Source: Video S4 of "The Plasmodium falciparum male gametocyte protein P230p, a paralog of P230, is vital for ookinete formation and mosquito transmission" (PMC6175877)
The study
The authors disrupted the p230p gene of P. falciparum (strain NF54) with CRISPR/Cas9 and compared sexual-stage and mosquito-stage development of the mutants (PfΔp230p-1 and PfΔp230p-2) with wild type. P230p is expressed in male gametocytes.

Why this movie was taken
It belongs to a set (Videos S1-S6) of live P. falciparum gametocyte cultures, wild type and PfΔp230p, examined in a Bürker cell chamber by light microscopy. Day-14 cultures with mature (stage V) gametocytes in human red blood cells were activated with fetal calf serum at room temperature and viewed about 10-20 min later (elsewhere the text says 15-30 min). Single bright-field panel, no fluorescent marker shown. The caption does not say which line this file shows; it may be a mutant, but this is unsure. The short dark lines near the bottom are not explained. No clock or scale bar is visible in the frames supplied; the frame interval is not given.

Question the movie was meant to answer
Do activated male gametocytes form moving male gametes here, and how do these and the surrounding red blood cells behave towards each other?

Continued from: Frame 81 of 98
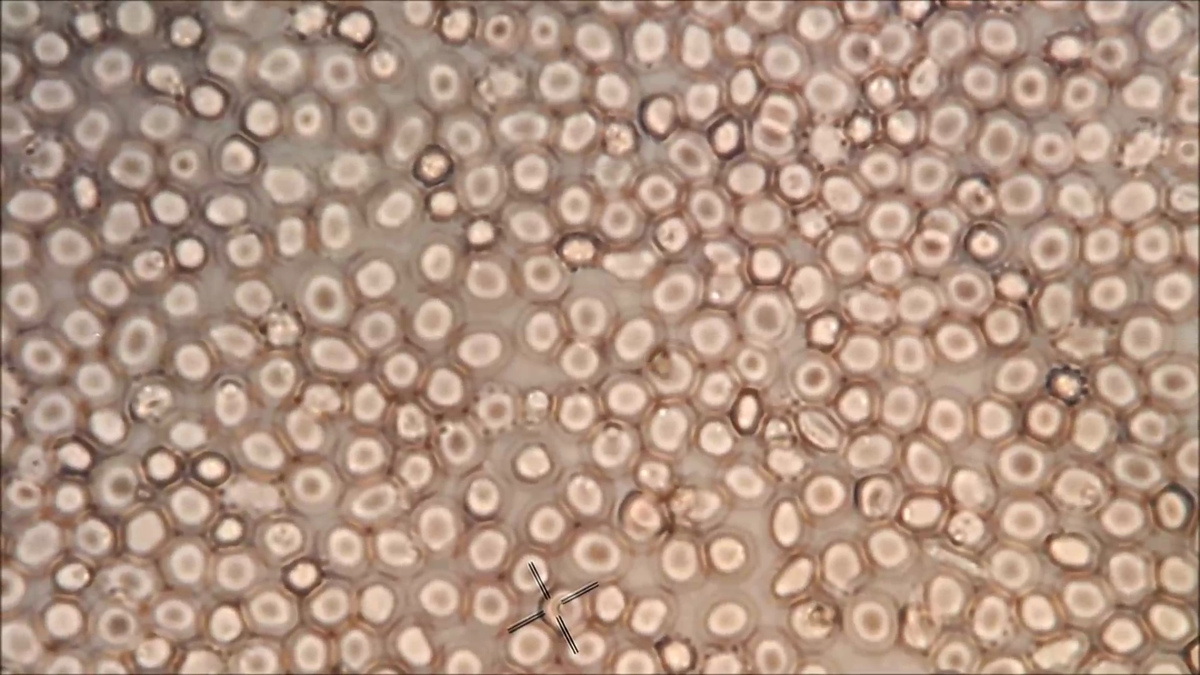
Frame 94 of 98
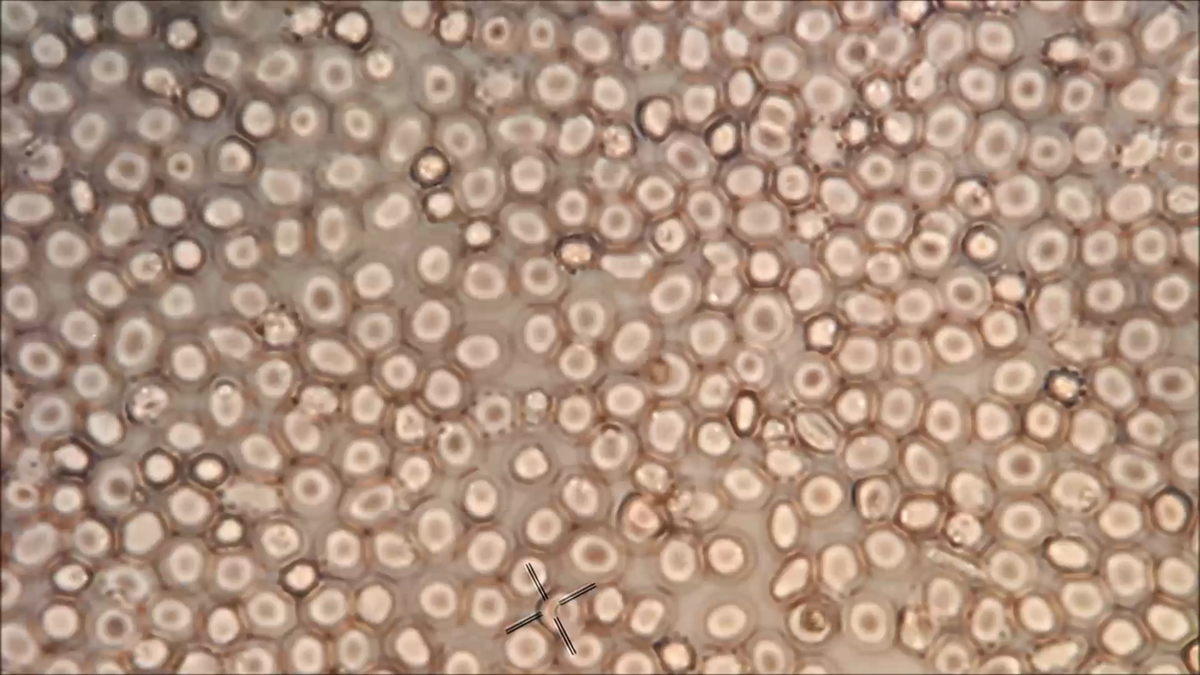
The restless bodies remain active to this point, while the red-cell layer stays passive. The one near the centre of the layer moves farther over the face of the far erythrocyte, withdraws to its rim as a dark arc, and slides partly back over the face. The second body shifts from the face of the speckled erythrocyte to its rim and returns over the middle, where its dark granules become distinct. Both contacts are therefore repeated and reversible, as expected if beating gametes move these bodies without sticking firmly to red cells; no flagellum is resolved.

Just below the centre, the tight group of granular and overlapping cells also changes in shading and fine shape more than ordinary cells do. Its members hold their places, so a weakly beating male among them is possible, but a loose remnant or focus changes could contribute. Crowding alone does not make this group an exflagellation centre. In the close-up, the spiky crenated cells, the dark-rimmed cells and the discs keep their neighbours.

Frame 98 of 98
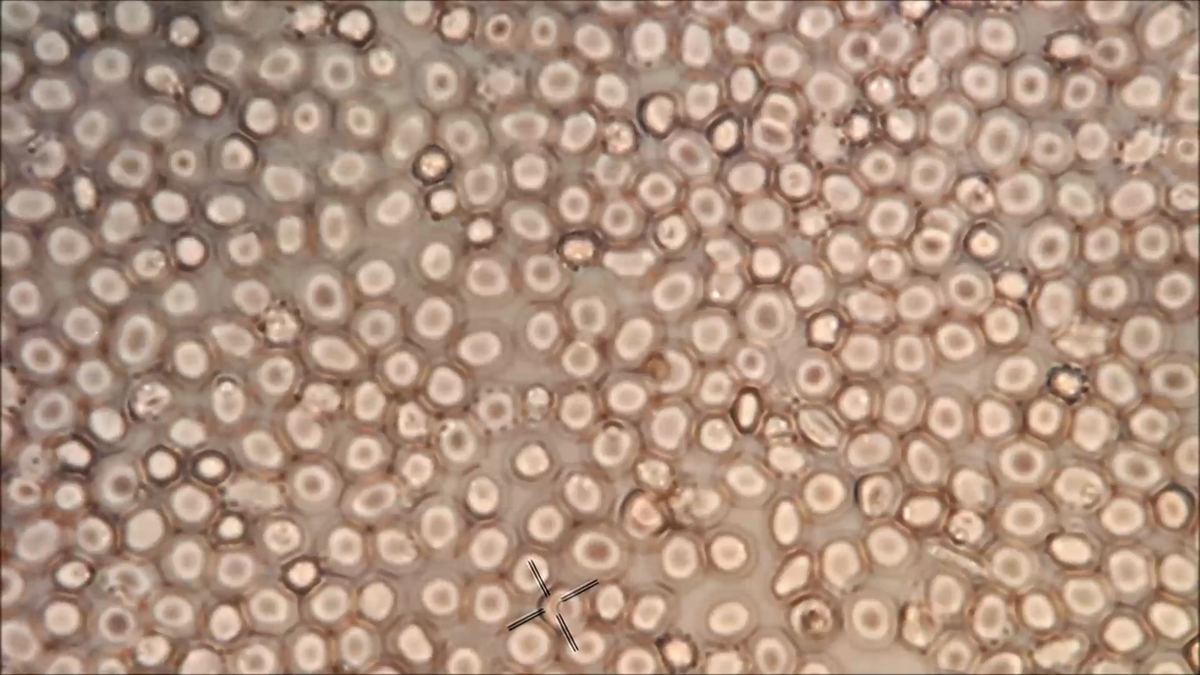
The culture ends with two small bodies still restless and the red cells still ungathered. The one near the centre of the layer shifts by up to about a sixth of a red-cell diameter per frame over the near edge of the far erythrocyte. The second turns over the face of the speckled erythrocyte, its dark granules, probably haemozoin, changing arrangement from frame to frame. The tight group just below centre again varies slightly without pulling its neighbours.

In the close-up, the discs, the spiky crenated cell, the granular cells and the dark-rimmed pair keep the same neighbours and only share the guide lines' small shift. The stillness of these cells is the useful comparison, because it makes self-driven movement the better explanation for the two bodies. They are probably exflagellating males, or remnants moved by attached gametes, although no flagellum is resolved.

Movement without clustering would fit gametes that beat but bind red cells poorly. The field alone cannot show that loss of P230p is the cause, nor identify the line filmed.

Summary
In this culture, mature gametocytes wait inside red cells until cooling and serum activate them. From other work, activated males then build eight flagellated gametes that beat free of a residual body (PMC10309588), and in wild type their surfaces bind erythrocytes.

Here nearly all cells stayed mechanically quiet. From frame 1 to frame 98 the erythrocytes, crenated cells and most granular cells kept their neighbours. Their shared shifts, also made by the guide lines, come from the imaging. The file joins two takes of the same field, with a cut between frames 27 and 28.

Two small bodies were the exceptions. One, near the centre of the layer, was on and beside an oval erythrocyte in the first take; in the second it roamed over that cell's face, shuttled through the gap between frames 52 and 68, and then worked over the edge of the erythrocyte on the far side. The other, near an edge of the field, moved repeatedly between a gap and the face of a speckled erythrocyte, its dark granules turning (frames 24, 64, 75, 96). Neither towed or gathered red cells.

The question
The movie probably does show active males. No flagellum or whip-like beat is resolved, but both bodies turn and push about continually. Within the second take the central body typically shifts about 7% of a red-cell diameter per frame, roughly twenty times more than the erythrocytes do. Bodies only about half as wide as a red cell should not differ so much from thermal jitter alone, although settled red cells are restrained. Pigmented male bodies with beating gametes, or remnants moved by them, explain this best, with moderate confidence.

The red-cell side is clearer. Both bodies touched erythrocytes repeatedly, but none was visibly towed and no exflagellation centre formed; such a centre is usually counted as an exflagellating male with more than four tightly associated red cells (PMC2851734). In a companion movie (S2), red cells heap into restless clusters. Two others (S5 and S6) show restless granular bodies without such clusters, like this one. Movement without red-cell binding is what a P230p mutant with an adhesion defect might show, but the caption does not name the line, so that remains an inference.

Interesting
First, movement and red-cell gathering come apart in this field. Male gametes of P. falciparum lacking the related protein P230 also fail to attach to erythrocytes, whereas P. berghei lacking P230p showed no observable fertilization defect (PMC2851734). P230p might help display or stabilise the adhesive surface in P. falciparum. Staining for P230 on mutant gametes, and counting moving bodies with and without attached red cells in both lines, would test this. A male lying above the layer could also miss the red cells, so focus height should be recorded.

Second, a few slender or lemon-shaped cells keep their shape throughout (frames 1, 28 and 98). They could be gametocytes that did not round up, suggesting incomplete activation, or red cells seen edge-on. Confidence is low. Staining for Pfs16 or Pfs25 and counting rounding over time would distinguish these.

Third, spiky crenated erythrocytes persist beside smooth discs, so this is clearly cell-to-cell variation, though its cause is unknown. Older or ATP-depleted cells might crenate and offer gametes a different surface. Gamete-binding assays on fresh discs and crenated cells could test this.

